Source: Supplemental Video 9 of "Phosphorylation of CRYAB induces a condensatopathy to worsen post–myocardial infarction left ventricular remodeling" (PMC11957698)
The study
The authors ask how CRYAB (αB-crystallin), a chaperone abundant in heart muscle cells, behaves inside living cells, and whether phosphorylation at serine 59 or the human disease mutation R120G changes that behaviour.

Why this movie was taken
It is one of a set of light-activation (optoDroplet) movies, one per CRYAB variant, with positive and negative controls. From the order in the text, this one is the R120G mutant; no label in the frames confirms it. Live HEK293A cells were transfected with full-length CRYAB-R120G fused to mCherry and Cry2, a plant protein that self-associates under blue light. Red is mCherry, so it shows where the fusion protein is. Confocal imaging, single panel, 40× oil objective, about 24 h after transfection; 488 nm light activates Cry2 and 561 nm images mCherry. The paper analyses 0 to 300 s of activation; no clock is printed and the frame interval is not given. Scale bar 20 µm.

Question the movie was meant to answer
How is the R120G fusion protein distributed in the cells, and does that distribution change during blue-light activation?

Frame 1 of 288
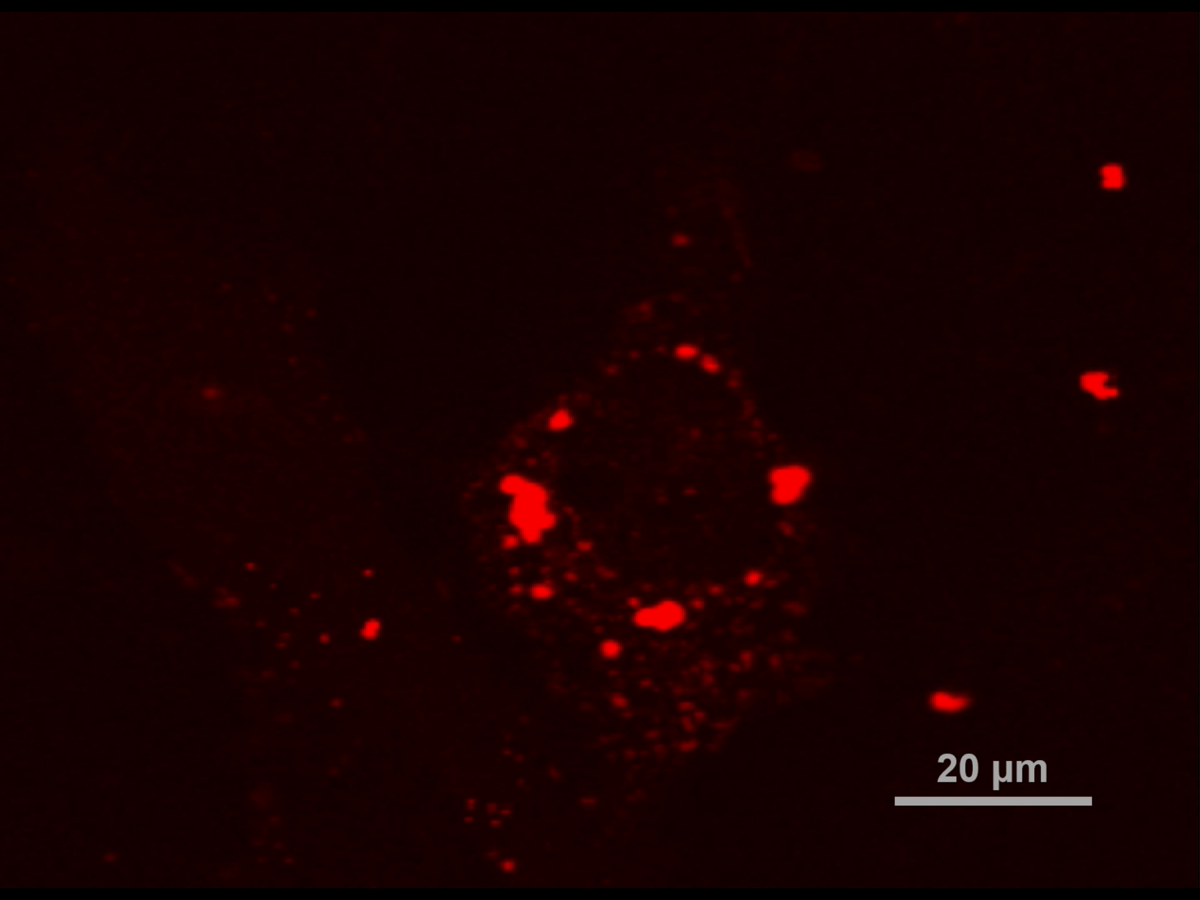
CRYAB is a small heat-shock protein that normally forms dynamic oligomers and holds unfolding client proteins in a soluble state. In other work, the R120G mutation destabilises these oligomers, and the protein accumulates in aggregates, as in desmin-related cardiomyopathy. Here CRYAB-R120G (variant inferred from video order) carries mCherry to report its location and Cry2, whose blue-light self-association adds extra contacts between molecules. The experiment asks whether that push draws soluble protein into new droplets, or whether the mutant is already committed to assemblies that light barely alters.

The fusion protein is already heavily condensed in this first frame. In the central cell, it sits in a few irregular, lobed bodies, the largest about 5–7 µm long, and in many puncta of around a micron or less. These ring a large oval region with little mCherry, probably the nucleus, and crowd the cytoplasm on one side of it. The lobed outlines suggest smaller particles that stuck together without rounding up as a liquid would, though shape alone cannot prove a solid. Diffuse signal is faint, so little soluble protein seems available, although clipped brightness in the big bodies prevents measuring the split. A neighbouring cell shows a dim haze and sparse puncta, probably reflecting lower expression.

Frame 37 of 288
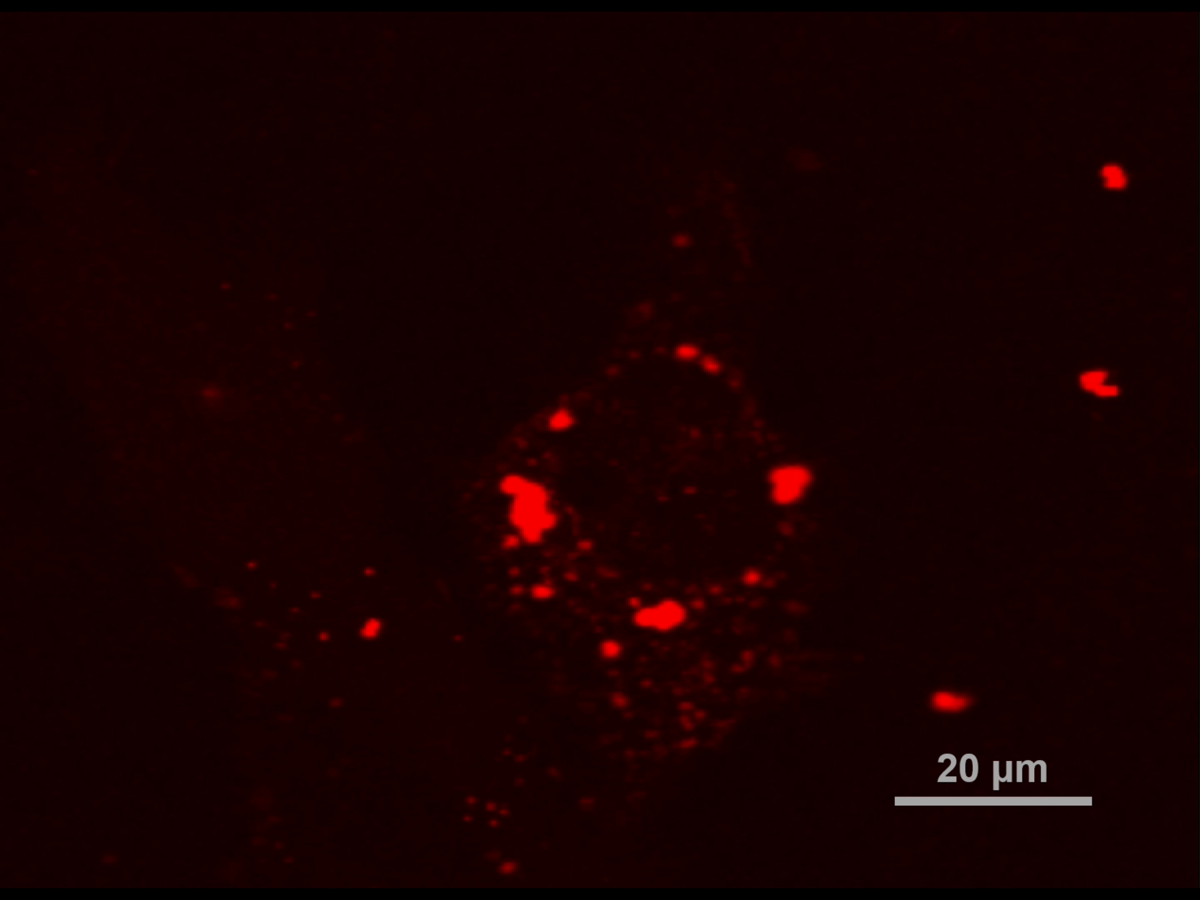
The CRYAB-R120G assemblies essentially hold their state through this first stretch of activation. In the central cell, the large lobed bodies keep their outlines and places around the presumed nucleus, and the two neighbouring puncta on its rim stay separate. Liquid droplets of this size, if touching, would be expected to fuse or round up, often within seconds to minutes. The retained lobes therefore favour a gel-like or solid material, although the interval is short and its duration is not printed.

No new population of puncta appears in the central cell or its dim neighbour. In responsive optoDroplet constructs, Cry2 clustering commonly becomes visible within seconds to a few minutes, so the soluble fusion protein is probably too scarce here, or already too tightly bound, for light to add much. The small puncta around the nuclear rim and in the cytoplasm dim by about a tenth, while the brightest faint speck within the presumed nuclear region becomes about a fifth brighter. Bleaching alone would dim both. A slight change of focal plane relative to the cell fits better, although a little recruitment into that one speck cannot be excluded.

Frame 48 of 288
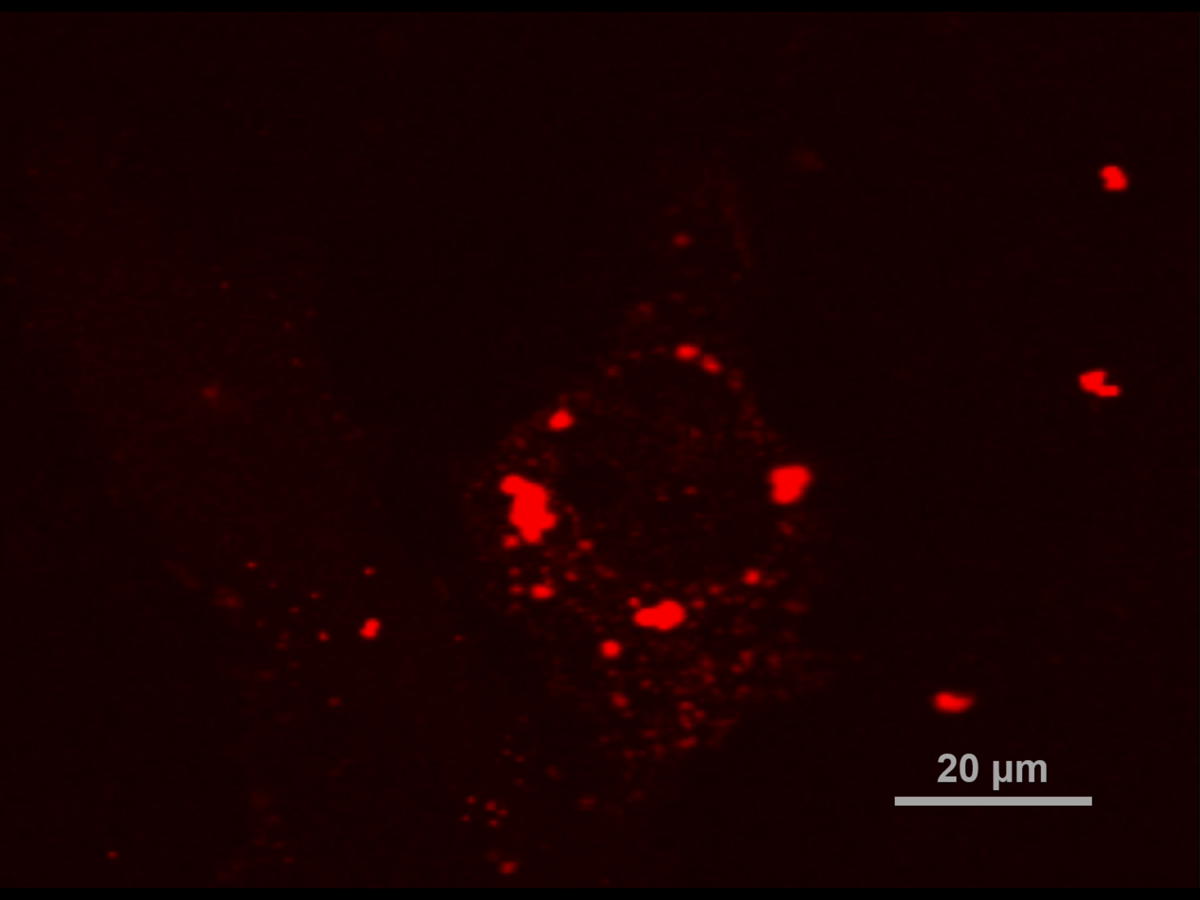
The CRYAB-R120G assemblies did not visibly change over this short interval. In the central cell, the large lobed bodies keep their outlines, the paired puncta on the nuclear rim still have not merged, and no new puncta appear there or in the dim neighbour.

The small cytoplasmic puncta add one clue: most keep the same arrangement relative to one another, with only slight flicker in brightness. Freely diffusing particles of this size would be expected to wander, and motor-driven cargo to make directed runs. These puncta are therefore probably held in place, perhaps by crowded cytoplasm, cytoskeleton or membranes, which would limit the collisions needed for growth. That restraint makes the missing fusion among separated puncta weak evidence about their material state; the unrelaxed lobes within single bodies remain the better argument for a gel-like or solid interior.

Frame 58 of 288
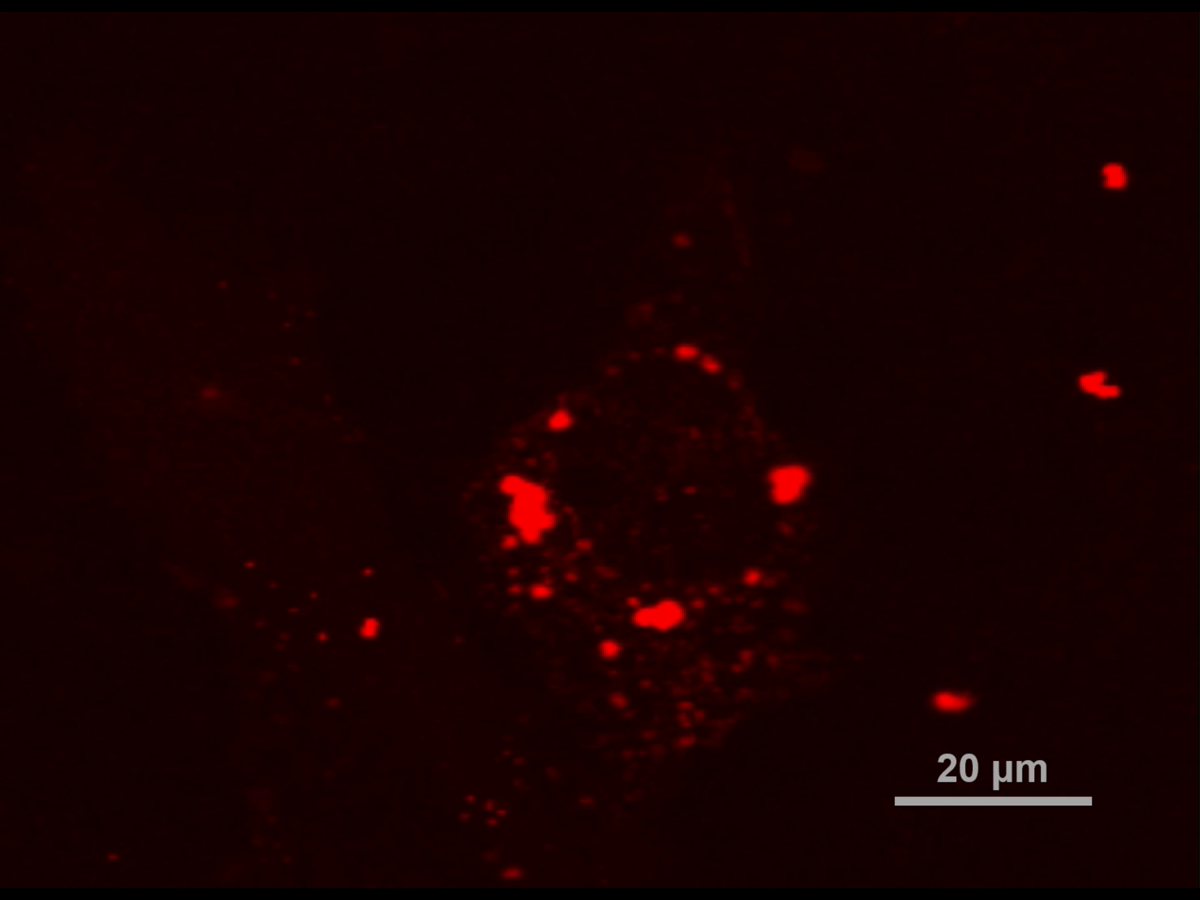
The CRYAB-R120G assemblies in the central cell again held their state. The large bodies keep their lobes, the paired puncta on the nuclear rim remain distinct, and no new puncta appear in the nuclear region, the cytoplasm or the dim neighbour beyond frame-to-frame flicker. Continued activation is therefore not visibly building condensates here, in line with a small or tightly bound soluble pool, although clusters below the resolution limit would be missed.

One small exception is the lowest punctum beneath the central cell, where the neighbour's haze also reaches, so its host cell is uncertain. It moves about 0.7 µm away from the central cell, most of it between two successive images, while the sparse group just above it keeps its places. Because those puncta did not move with it, whole-field drift is an unlikely cause; local cytoplasmic movement or brief release from a tether is possible. So the restraint suggested earlier is not absolute, but this shift brought no contact or fusion and says little about the material inside.

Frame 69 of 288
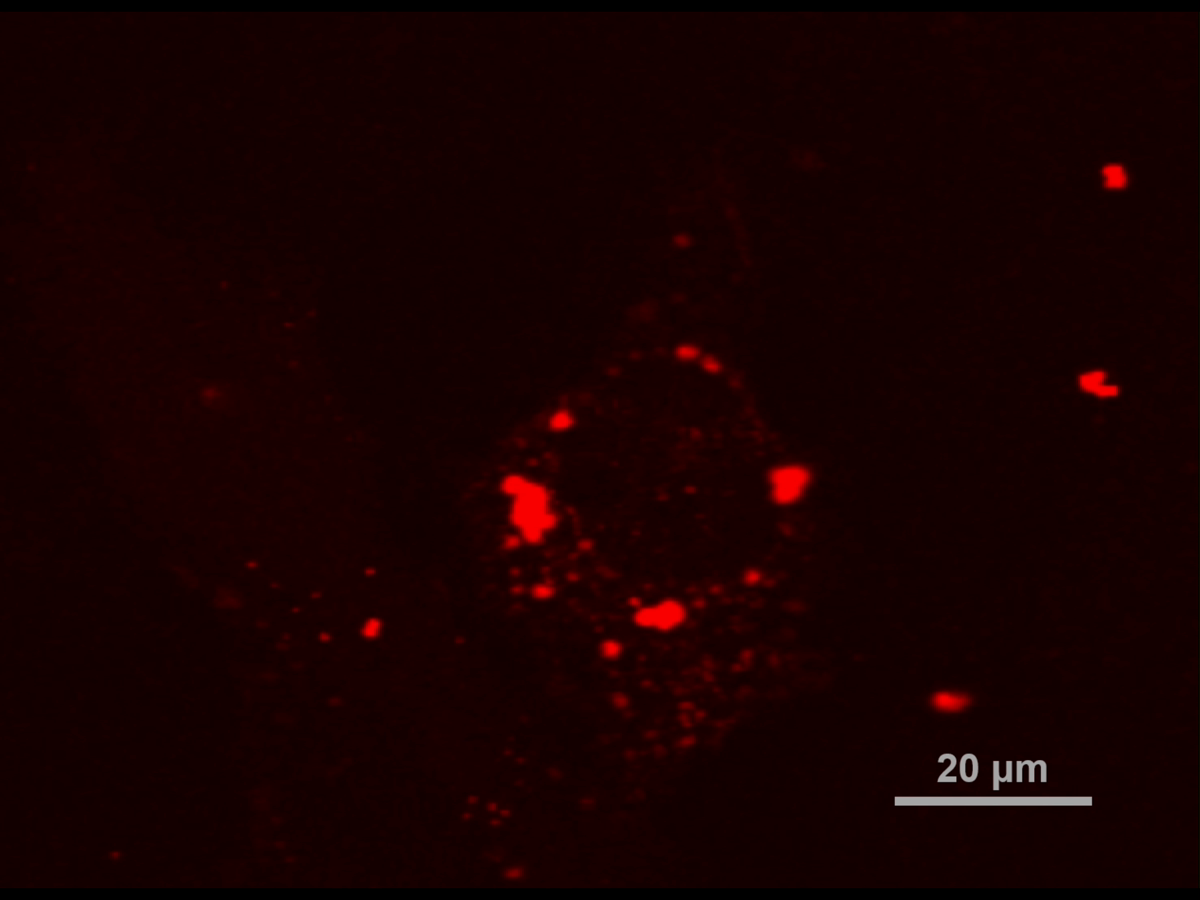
The CRYAB-R120G assemblies again show no visible response to continued activation. In the central cell, the lobed bodies have neither rounded up nor grown, the paired puncta on the nuclear rim stay apart, and the dim neighbour gains no new puncta.

The faint specks inside the presumed nuclear region keep the same positions, so they are probably real, lasting assemblies rather than noise. The brightest one is unchanged, but several fainter ones become slightly more distinct while rim and cytoplasmic puncta dim by a similar small amount. A small change in focal plane would produce both trends, and is likelier than light gathering soluble protein only into the faintest specks. A single optical plane cannot show whether they lie in the nucleus or in cytoplasm just above or below it.

The central cell's bodies on the side facing the neighbour and the neighbour's brightest punctum shift together by 0.1–0.2 µm, while the body on the opposite side barely moves. This probably reflects slight cell movement or scan distortion rather than independent motion of the assemblies.

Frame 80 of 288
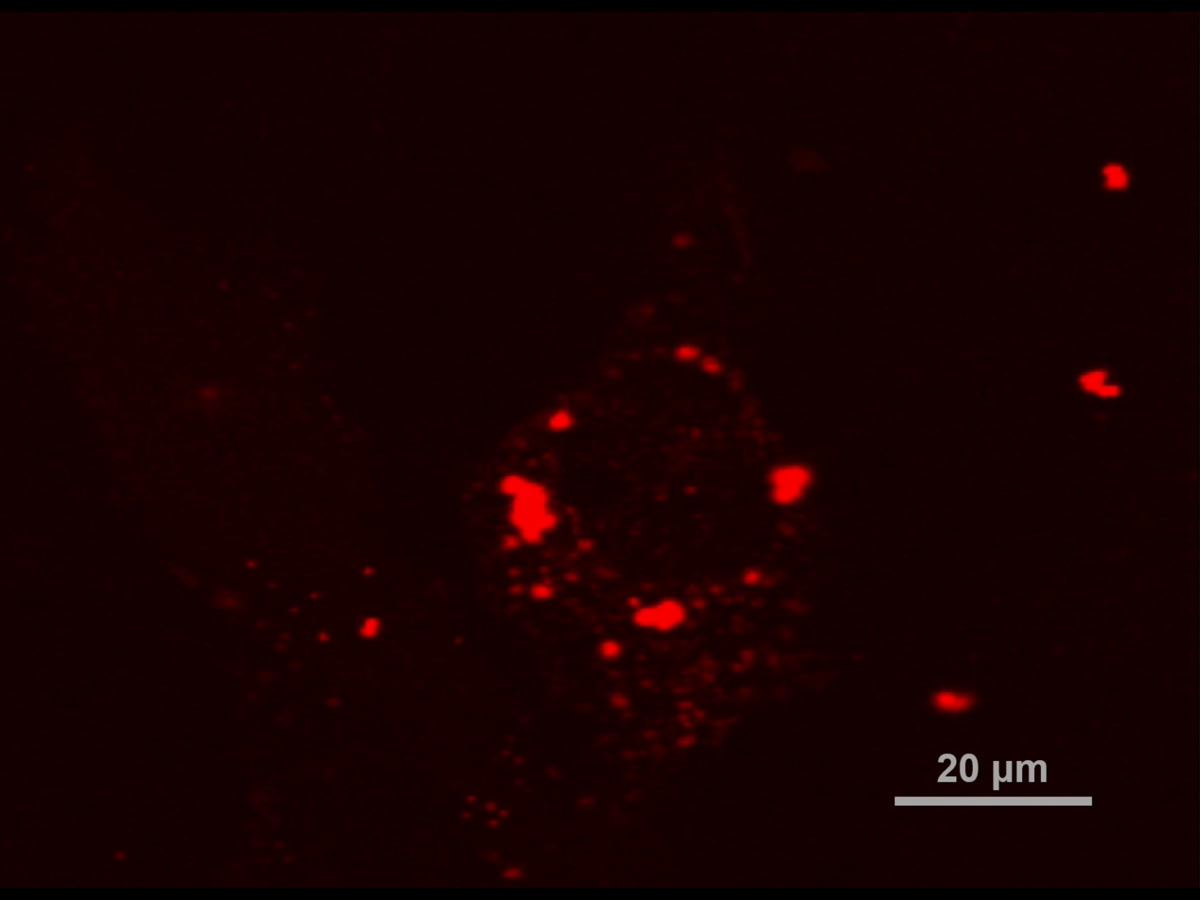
The CRYAB-R120G assemblies again did not visibly respond to activation. The central cell keeps its large bodies, paired rim puncta and faint central specks, and neither it nor the dim neighbour gains lasting new puncta.

The lower perinuclear body offers a close-range test of fusion. It keeps the narrowing between its two lobes, and a small punctum almost against its edge stays distinct. Fluid material already joined by such a neck would be expected to round up under surface tension, so the persistent lobes add support for a stiff or very viscous interior. The punctum is weaker evidence, because a thin gap or a difference in depth could keep the two apart.

The isolated bodies beyond the central cell are equally stable, but with no detectable haze around them they could be aggregates in low-expressing cells or remnants of dead ones, so they say little about recruitment.

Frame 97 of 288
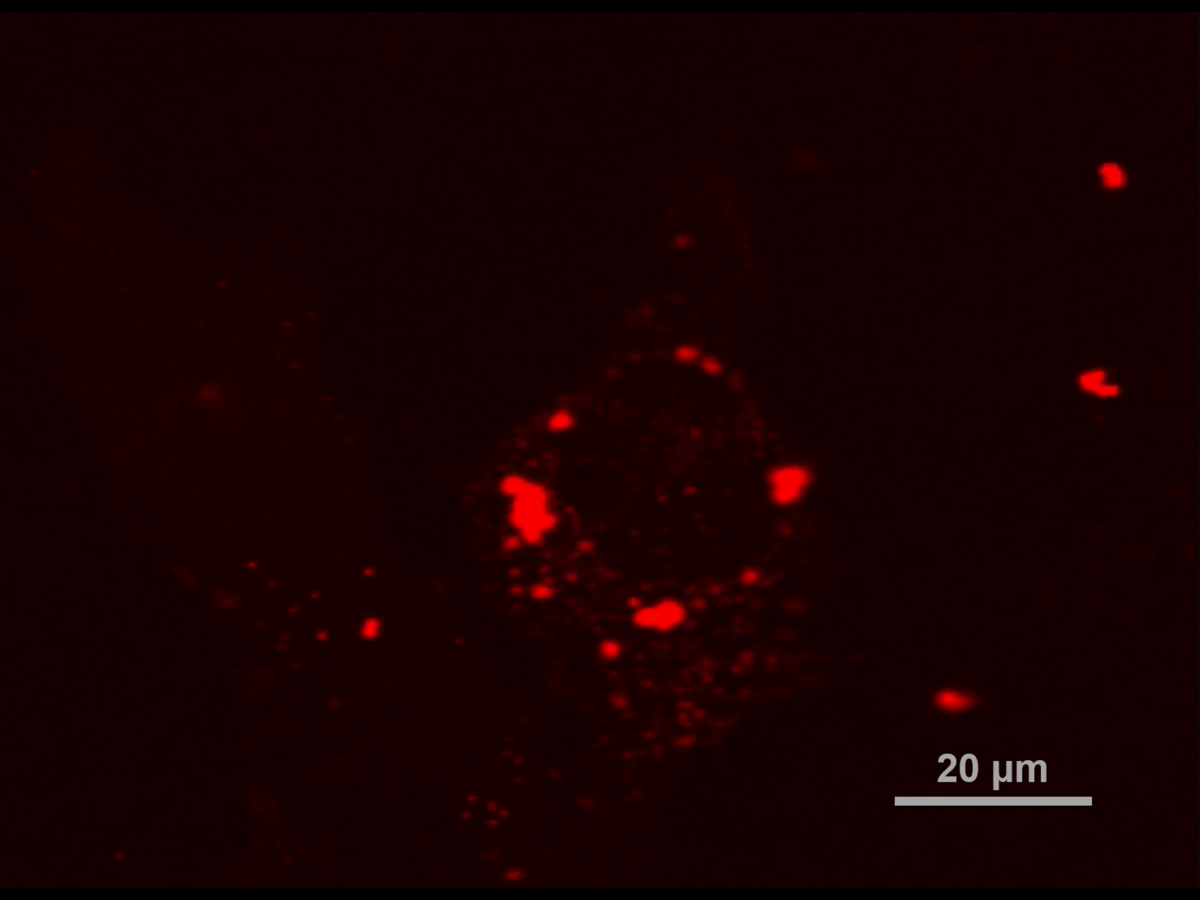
The CRYAB-R120G assemblies again show no visible response to continued activation. The central cell's lobed bodies, including the notched one on the nuclear rim, keep their outlines, the paired rim puncta stay separate, and no lasting new puncta appear. If the 288 frames span the analysed 300 s evenly, about 100 s have passed, long enough for responsive Cry2 fusions in other work to cluster visibly.

The dim neighbour's haze is not lower than the diffuse background in the central cell's nuclear region and upper extension. The two cells may therefore hold similar soluble levels and differ mainly in how much protein is already in assemblies, though cell thickness and out-of-focus light make the comparison rough. This haze does not break up into new puncta in either cell. Light-driven Cry2 assembly depends on concentration, so the soluble fusion protein may sit below the threshold in both. That would explain the silence without showing that R120G itself resists recruitment; in the central cell, prior capture of most protein in stable assemblies is a likely reason why so little is left.

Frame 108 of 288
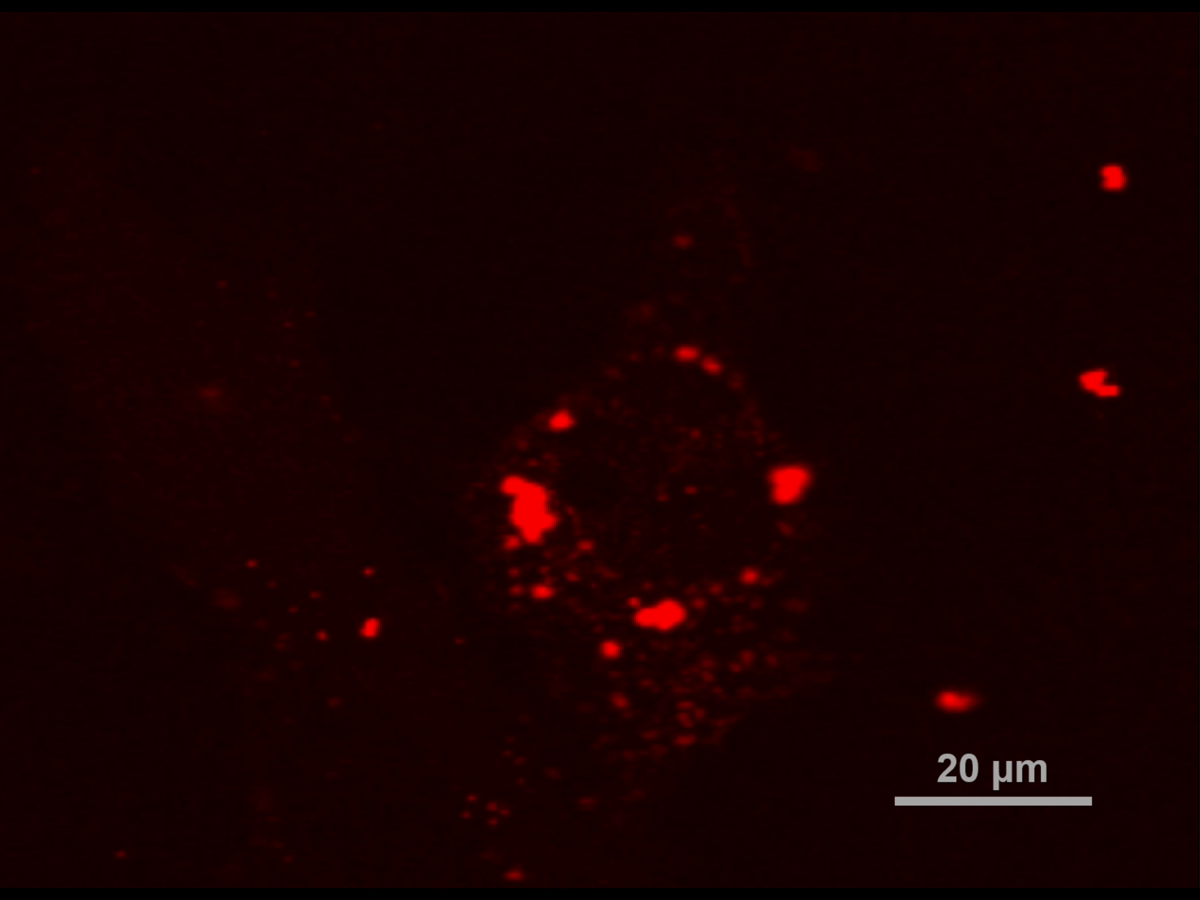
The CRYAB-R120G assemblies still show no visible response to activation. The central cell's lobed bodies and paired rim puncta persist unchanged, and neither this cell nor the dim neighbour gains lasting new puncta. Continued light is probably still finding little protein free to assemble.

The isolated bodies beyond the central cell add a modest clue about material. One keeps a deep cleft between its two arms, which surface tension would be expected to close in a freely flowing droplet. Another, farther from the cell, shifts by roughly 0.2 µm and its outline changes slightly while the cleft body stays put. It has not become rounder, so a small turn or tilt of a stiff, loosely held particle is more likely than flow, though a slight focus change could look similar. Because these bodies may be remnants of dead cells, they support a solid-like R120G aggregate only weakly and do not test recruitment in living cytoplasm.

